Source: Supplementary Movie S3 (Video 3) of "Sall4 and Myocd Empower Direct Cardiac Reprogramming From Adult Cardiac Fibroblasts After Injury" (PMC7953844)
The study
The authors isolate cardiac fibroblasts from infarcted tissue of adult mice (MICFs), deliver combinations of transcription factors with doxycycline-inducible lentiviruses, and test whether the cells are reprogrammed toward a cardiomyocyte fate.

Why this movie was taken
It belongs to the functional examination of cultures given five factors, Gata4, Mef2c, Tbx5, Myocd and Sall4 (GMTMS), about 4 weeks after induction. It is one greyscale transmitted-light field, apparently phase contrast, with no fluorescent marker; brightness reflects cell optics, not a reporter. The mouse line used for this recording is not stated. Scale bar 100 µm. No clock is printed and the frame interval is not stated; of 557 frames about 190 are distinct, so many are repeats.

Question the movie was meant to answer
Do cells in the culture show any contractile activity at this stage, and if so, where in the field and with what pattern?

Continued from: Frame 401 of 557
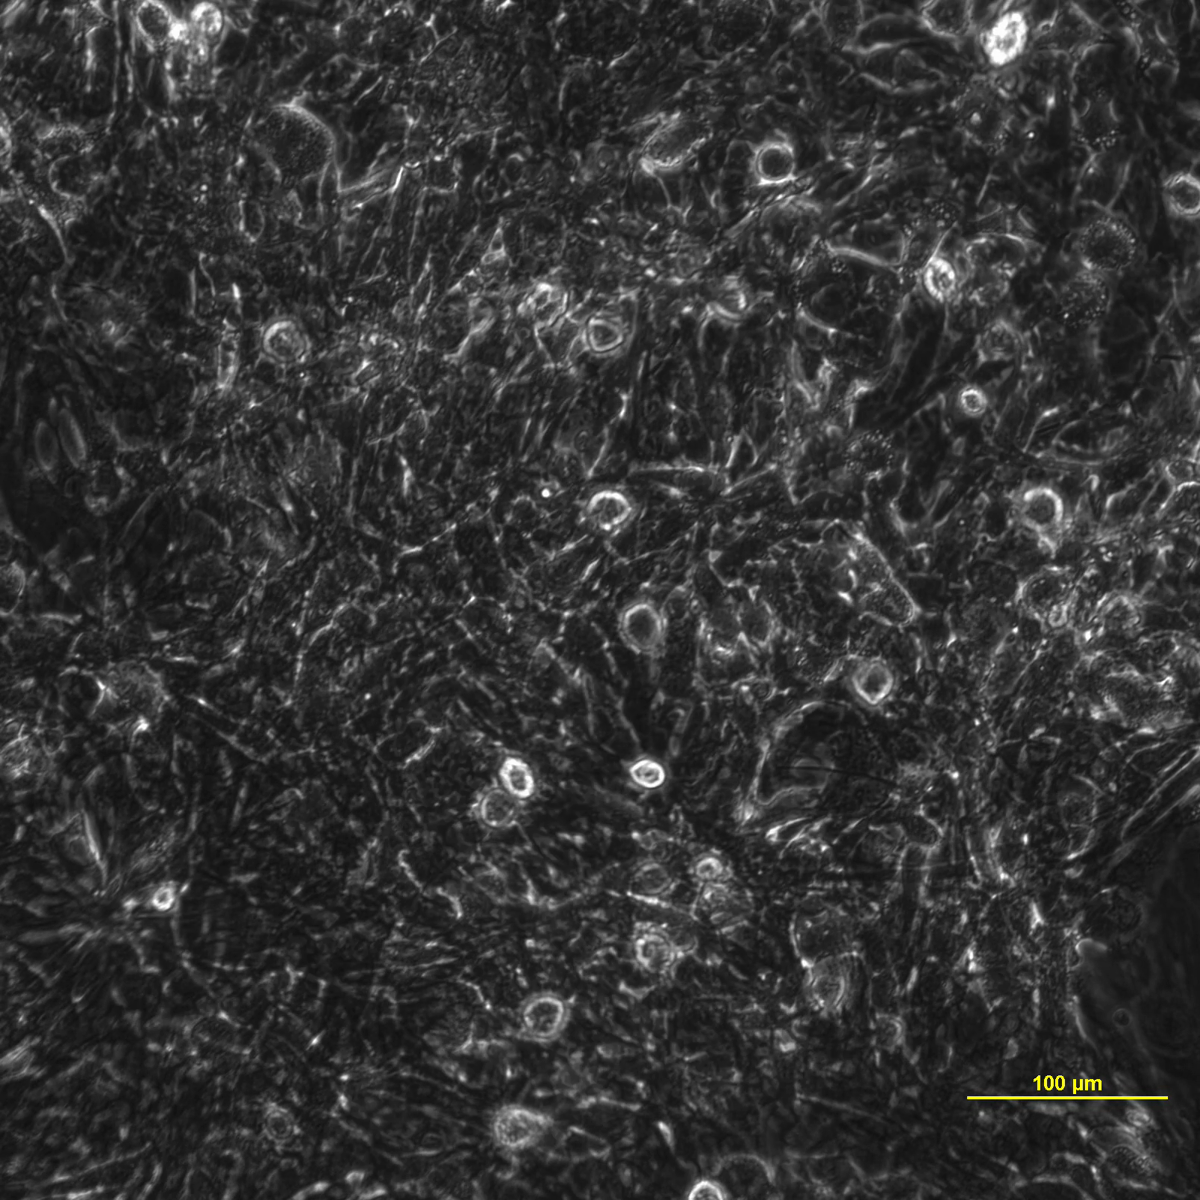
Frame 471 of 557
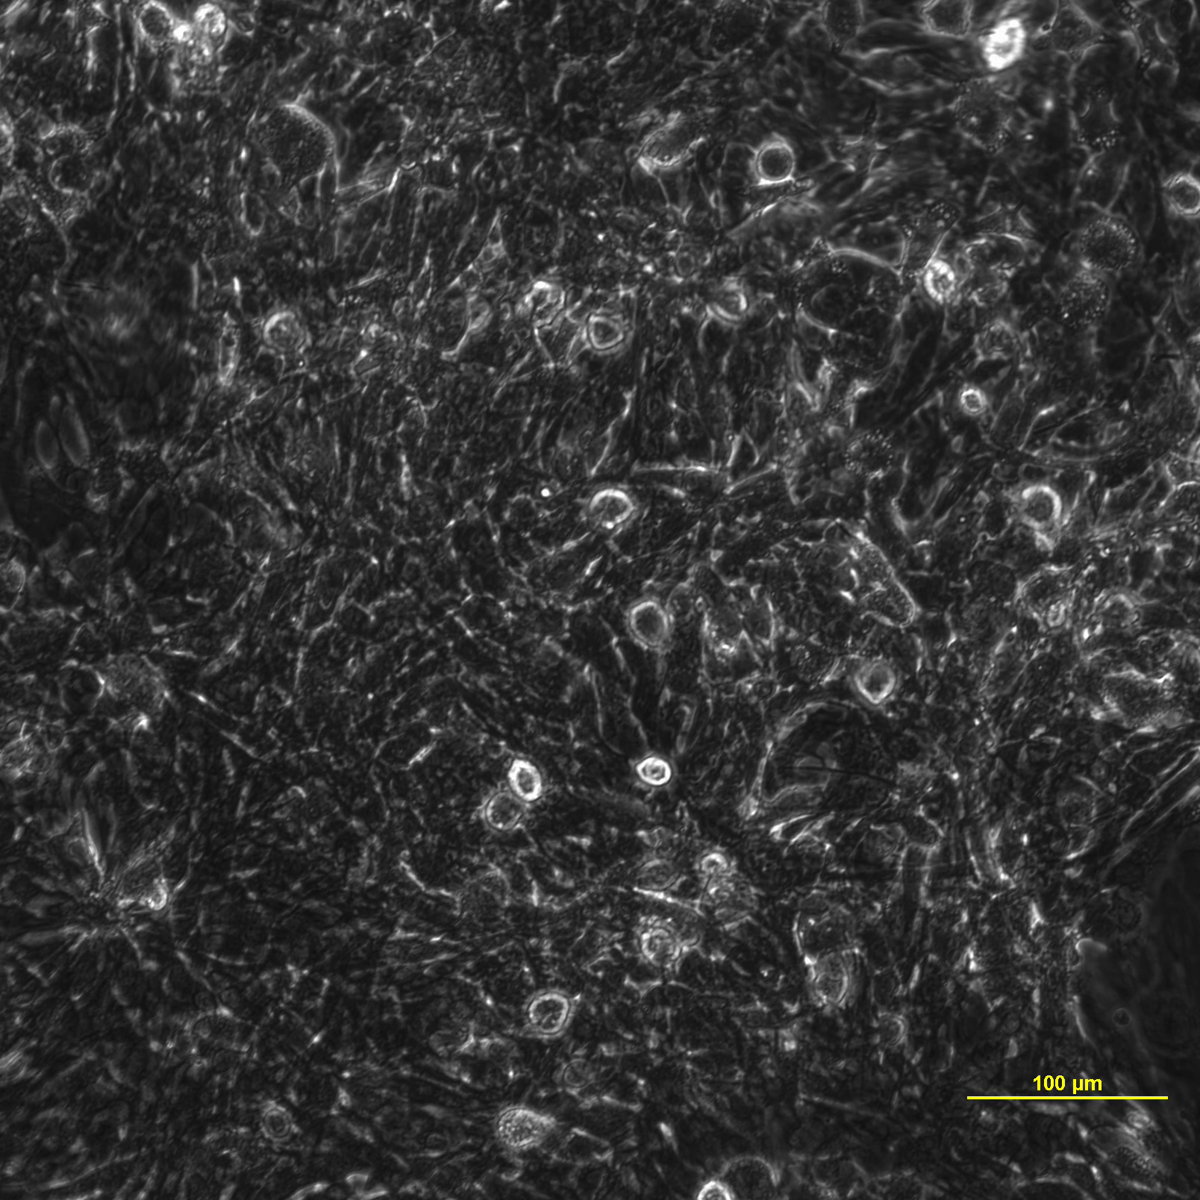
The sixth lower-left contraction ends, the culture rests, and a new beat starts in the upper left and spreads along the top. The two bright lower-centre cells return about 4 µm right, most of it at the first step and the remainder as a slow creep, while the left-hand fan lengthens and slides back. Stretched matrix and neighbours would drive such a return as contractile force falls. The main regions then stay nearly still for about four pictures, the longest pause since the second beat. Within it, only the small patch right of and below the centre shifts about 1 µm, as it did in an earlier rest.

Upper-left tissue then moves about 3-4 µm up. In the last step it swings back several micrometres toward a focus below the top margin, while tissue further along the top moves about 3 µm up and left and the topmost upper-right cell shifts about 4-5 µm toward the middle of the field. The lower-centre cells move less than 1 µm. The upper right may again precede the lower left, but the upper left is the first to move.

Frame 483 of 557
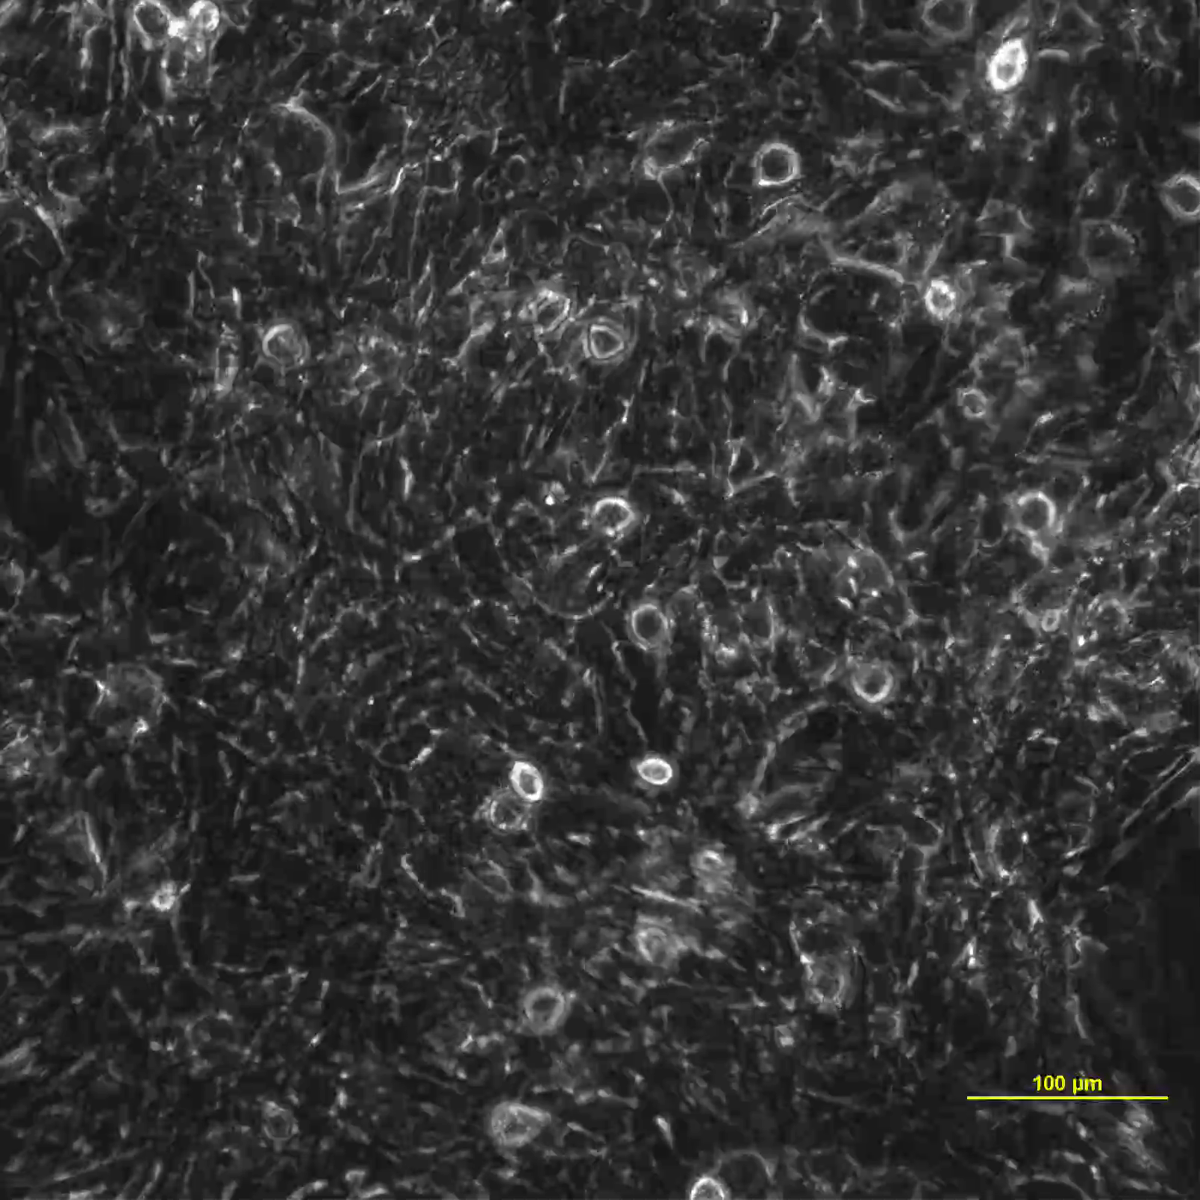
The beat that began in the upper left now reaches the upper-right and lower-left tissue almost together. In the first step, the topmost upper-right cell moves about 7 µm down and toward the middle. At the same time, the lower-centre cells jump about 5-6 µm left and up, and a rounded cell in the upper left drops about 5 µm as its region lets go. The upper left therefore relaxes as the two later regions shorten.

One picture later, the upper-right cells descend another 6-7 µm, while the bright lower-centre pair returns to its starting places. The left-hand fan's base is compact and still displaced toward the lower centre, and cells below the pair remain about 2-4 µm up and left. The lower-left tissue has therefore probably not fully relaxed, and the pair's return may combine partial release with the opposing upper-right pull.

The upper-right lead has vanished, while the upper-left lead has not. A single activation that reaches the two regions by routes of varying delay fits this at least as well as separate pacemakers with variable intervals.

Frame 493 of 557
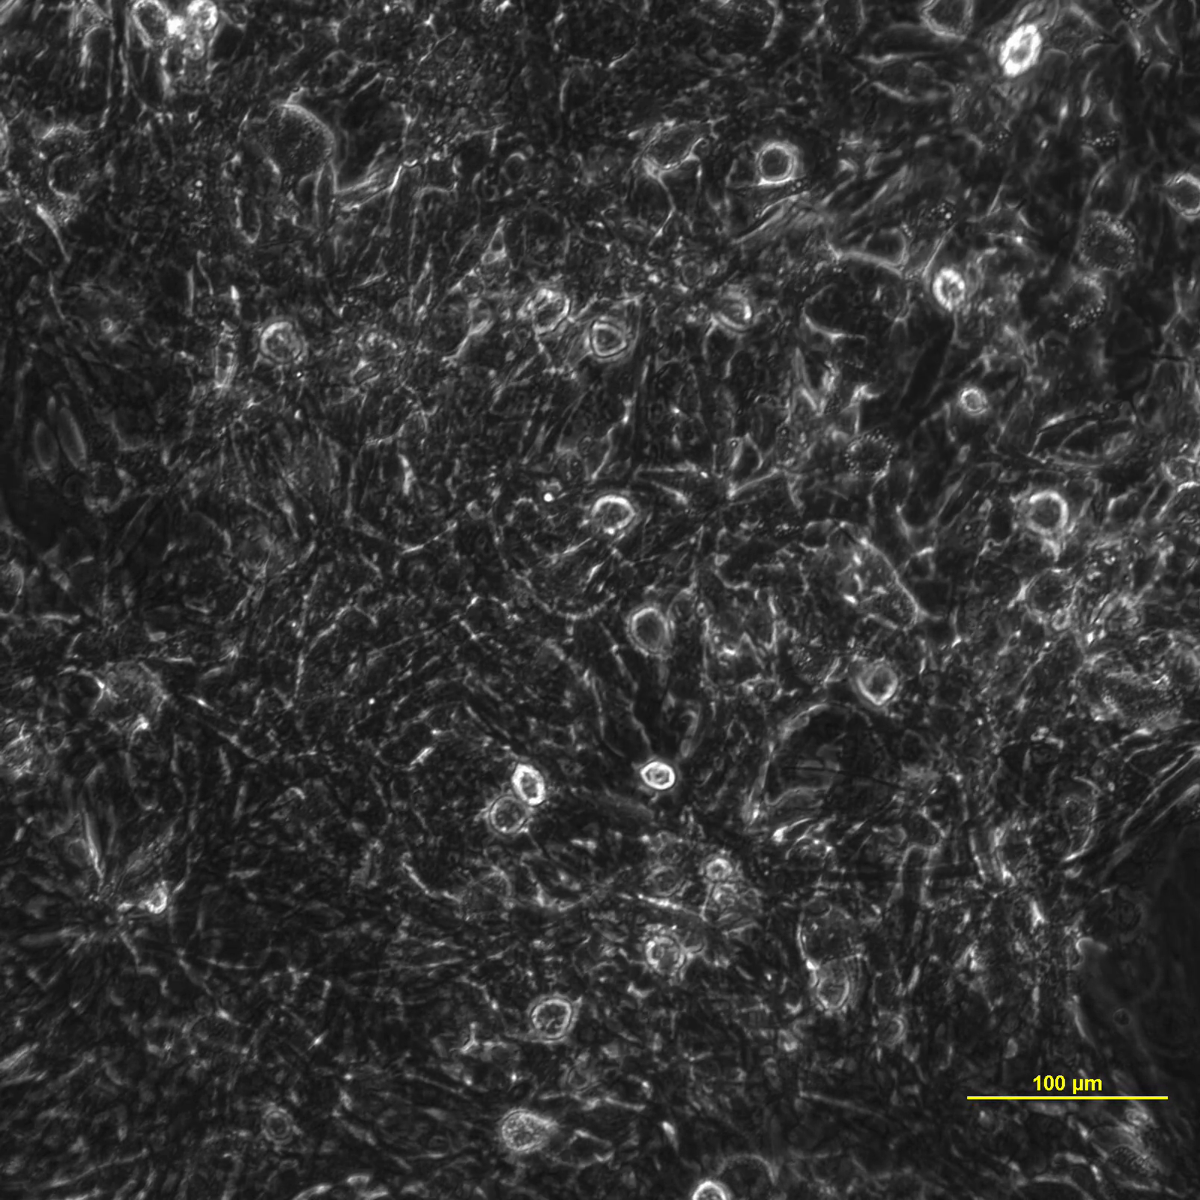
Both contractile regions now relax in the same sampled step, ending a beat that they had also begun almost together. The sheet first holds through near-identical, probably repeated images. The topmost upper-right cell then springs about 9 µm up and outward, and two cells below it move 5-6 µm away from the patch's middle. The small rounded cell again stays put but becomes crisper, as in earlier releases.

On the lower-left side, the bright lower-centre cells slip only about 2 µm, but several cells below them recoil 4-7 µm down and right, their surroundings sharpen, and the left-hand fan opens into long, crisp rays. This confirms that tissue there was still shortened, so the lower-centre cells' earlier return was a poor sign of relaxation.

Near-simultaneous onset and release make this the most synchronous beat so far. Intermittent electrical or stretch coupling would explain it, but so would two independent, irregular pacemakers happening to coincide.

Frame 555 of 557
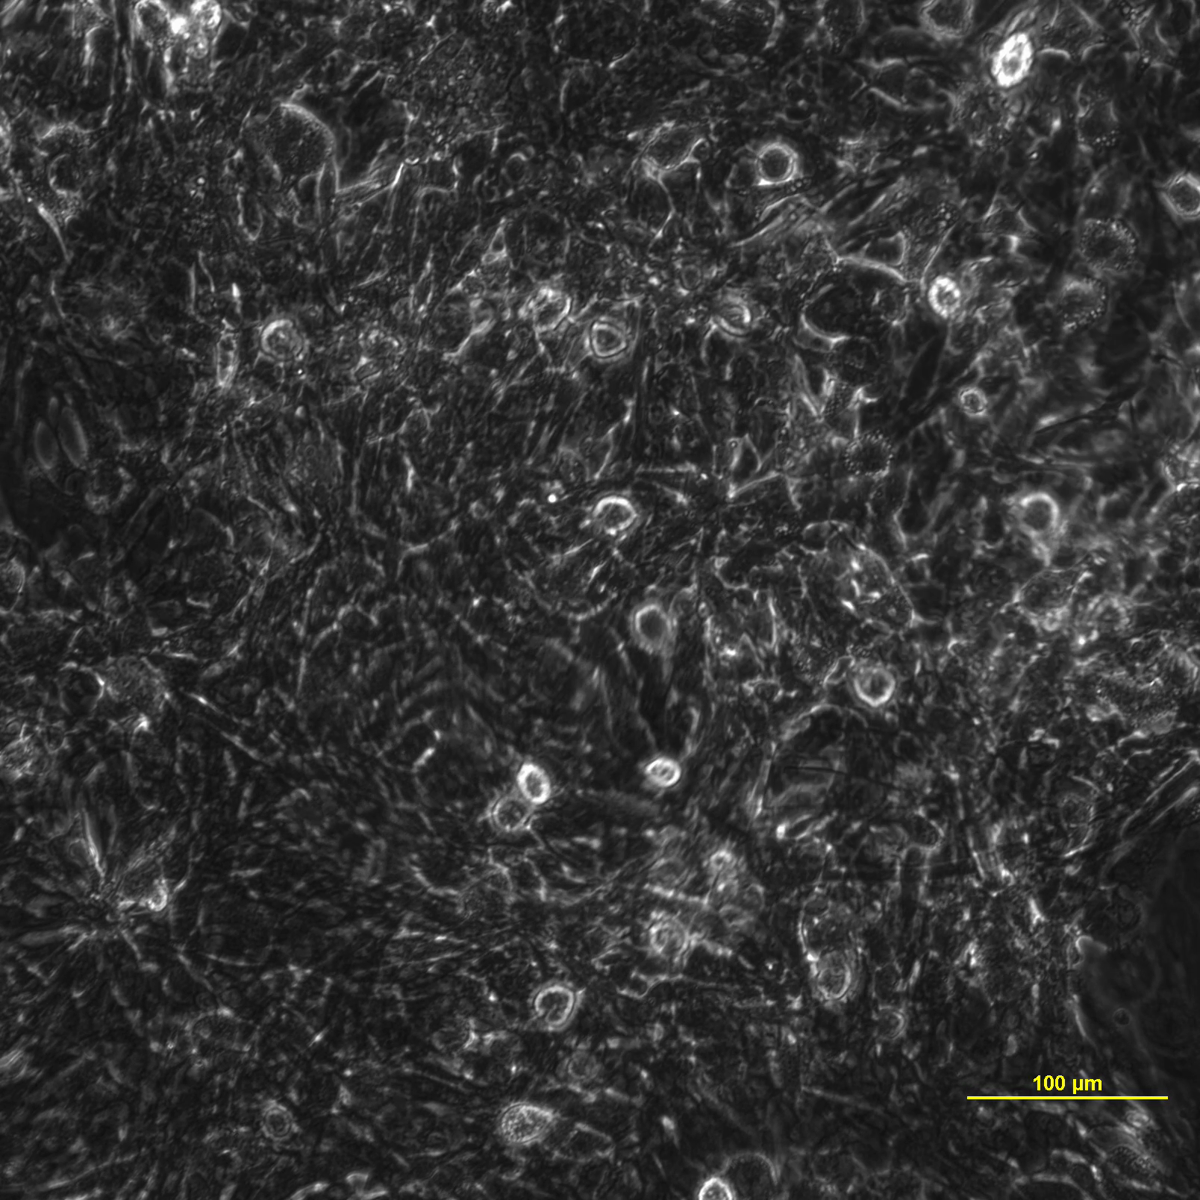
The culture rests briefly and then starts an eighth beat, which begins in the upper left and travels along the top into the upper right. The last release first settles by a few micrometres. Upper-left tissue then moves about 4 µm up and swings back toward a focus there. In that same picture and the next, the topmost upper-right cell is drawn about 9 µm toward the middle in two steps. Those steps follow the upper left as they did in earlier beats, so they belong to the contraction and are not passive creep.

The upper-right tissue then shortens deeply: the top cell drops about 8 µm, the right-hand cell moves up and left, and cells in the centre rise about 5 µm toward them. The small rounded cell again stays put.

In the last step the right-hand cell falls back about 7 µm while the upper cells stay low. The lower-centre pair is pulled about 3-4 µm right, and the cells below sit up to 5 µm higher. That is a tug toward the upper right; the lower-left tissue is not yet shortening. The near-synchrony of the previous beat has not held. The recording cannot identify the contracting cells or confirm a cardiomyocyte fate.

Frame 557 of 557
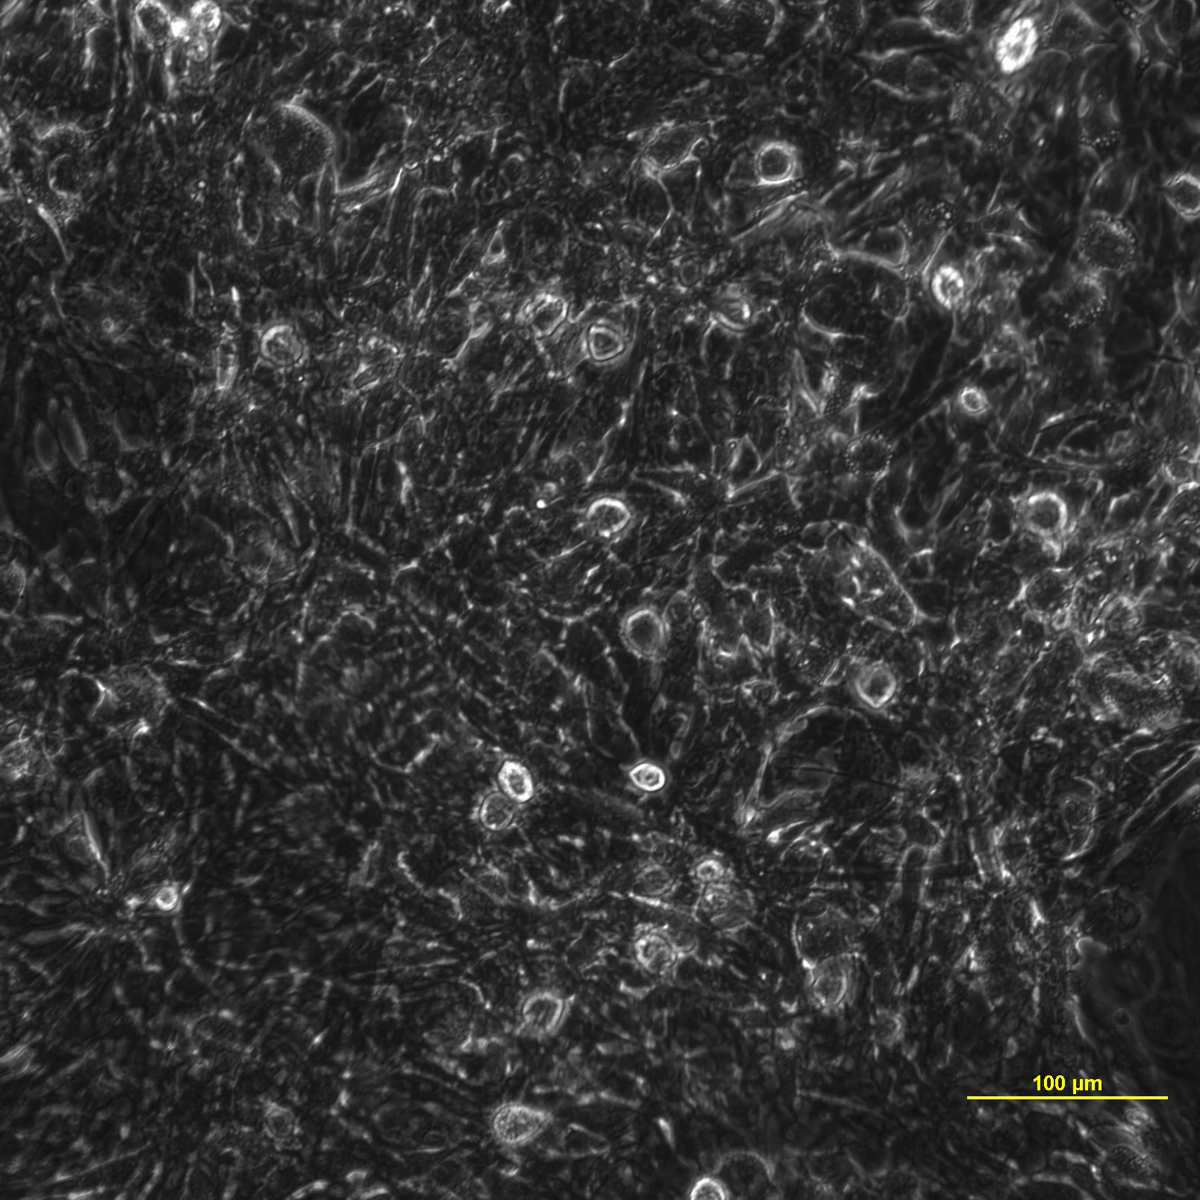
The lower-left tissue starts its eighth contraction while the upper-right tissue lets go. After one repeated image, everything changes in a single step. The lower-centre cells travel about 8-9 µm left, reversing the rightward tug, and the left-hand fan's base slides about 5 µm toward them and looks compact and round. The two sides again close on the tissue between them, where the shortening must lie. Cells below move about 7-9 µm left, most of them also downward, because the upward tug on them has gone.

The topmost upper-right cell rises about 8 µm and the one below it about 5 µm, consistent with recoil, while the small rounded cell stays put. Losing that opposing tug probably lengthened the leftward slide.

The order is again upper left, upper right, then lower left. The movie ends before the lower-left tissue relaxes. It leaves spontaneous, recurrent contraction that spreads through a linked sheet in a varying order, with the link, electrical or by stretch, unresolved.

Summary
Fibroblasts from infarcted heart, about four weeks after induction of the five factors, form a crowded sheet in which at least three regions shorten quickly and recoil. In cardiac muscle, calcium release lets myosin pull on actin, and calcium reuptake permits relaxation. The recoil here probably comes from stretched matrix and passive neighbours, which also carry many rounded cells along. No interval is stated, so times are frame numbers; a new picture appears evenly, about every nine frames. The lower-left tissue contracts eight times, starting near frames 20, 103, 168, 251, 325, 390, 474 and 557, and the upper right also eight times. The left margin or upper left moves before every beat, with onsets near 11, 94, 159, 223, 279, 344, 381, 446-455 and 511. In the first three beats shortening passes from the left margin to the lower-left centre and then the upper right. From the fourth it runs along the top; the lower left then contracts with the upper right (251, 474) or after it (325, 390, 557). Rests show settling of a few micrometres, and a small patch right of and below the centre sometimes shifts 1-2 µm on its own. The movie ends with the lower-left tissue contracting and the upper right releasing.

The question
Yes, the culture contracts, and the movie shows this clearly. Repeated fast out-and-back movements with opposing local directions (frames 11-47, 94-130, 223-278, 455-500) rule out drift or steady stress-fibre tension as the main cause. Activity involves the upper left, the tissue between the left-hand fan and the lower-centre cells, the centre and the upper right; the lower right margin barely moves. The pattern is recurrent and sequential, with lower-left onsets 65-83 frames apart and a varying order between regions. The movie only partly answers the finer question: passive tugging hides which cells contract, the frame interval is unknown so no rate in seconds can be given, and nothing here confirms cardiomyocyte identity or how the regions are coupled.

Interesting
1. The upper left leads every beat, but the route from there changes, and the delay to the lower left grows from one picture to about five. One activation spreading through a patchy sheet would explain this, and in other work fibroblasts between heart muscle cells slow conduction about tenfold (PMC3123623). Separate pacemakers, or stretch passed between regions, remain possible; nine upper-left movements against eight elsewhere means one did not spread everywhere. I am confident of the order, less of its cause. Fast calcium imaging with a gap-junction blocker, a stretch-channel blocker or a cut between regions would separate these.

2. The small rounded cell in the upper-right patch stays within about 0.6 µm while its neighbours move 5-13 µm, yet changes sharpness. It may lie at another height, be loosely attached, or sit where pulls cancel. I am confident it stays put, but not why. Confocal stacks and displacement mapping would tell.

3. The left-hand fan's base slides about 3-5 µm toward the lower-centre cells in every lower-left contraction and can look more compact then (frames 401, 557). Since both sides close on the tissue between them, the fan is more likely an anchorage being pulled than the source, though it could contract as well. Traction force microscopy, followed by α-actinin and cardiac troponin staining of the same field, would distinguish them.

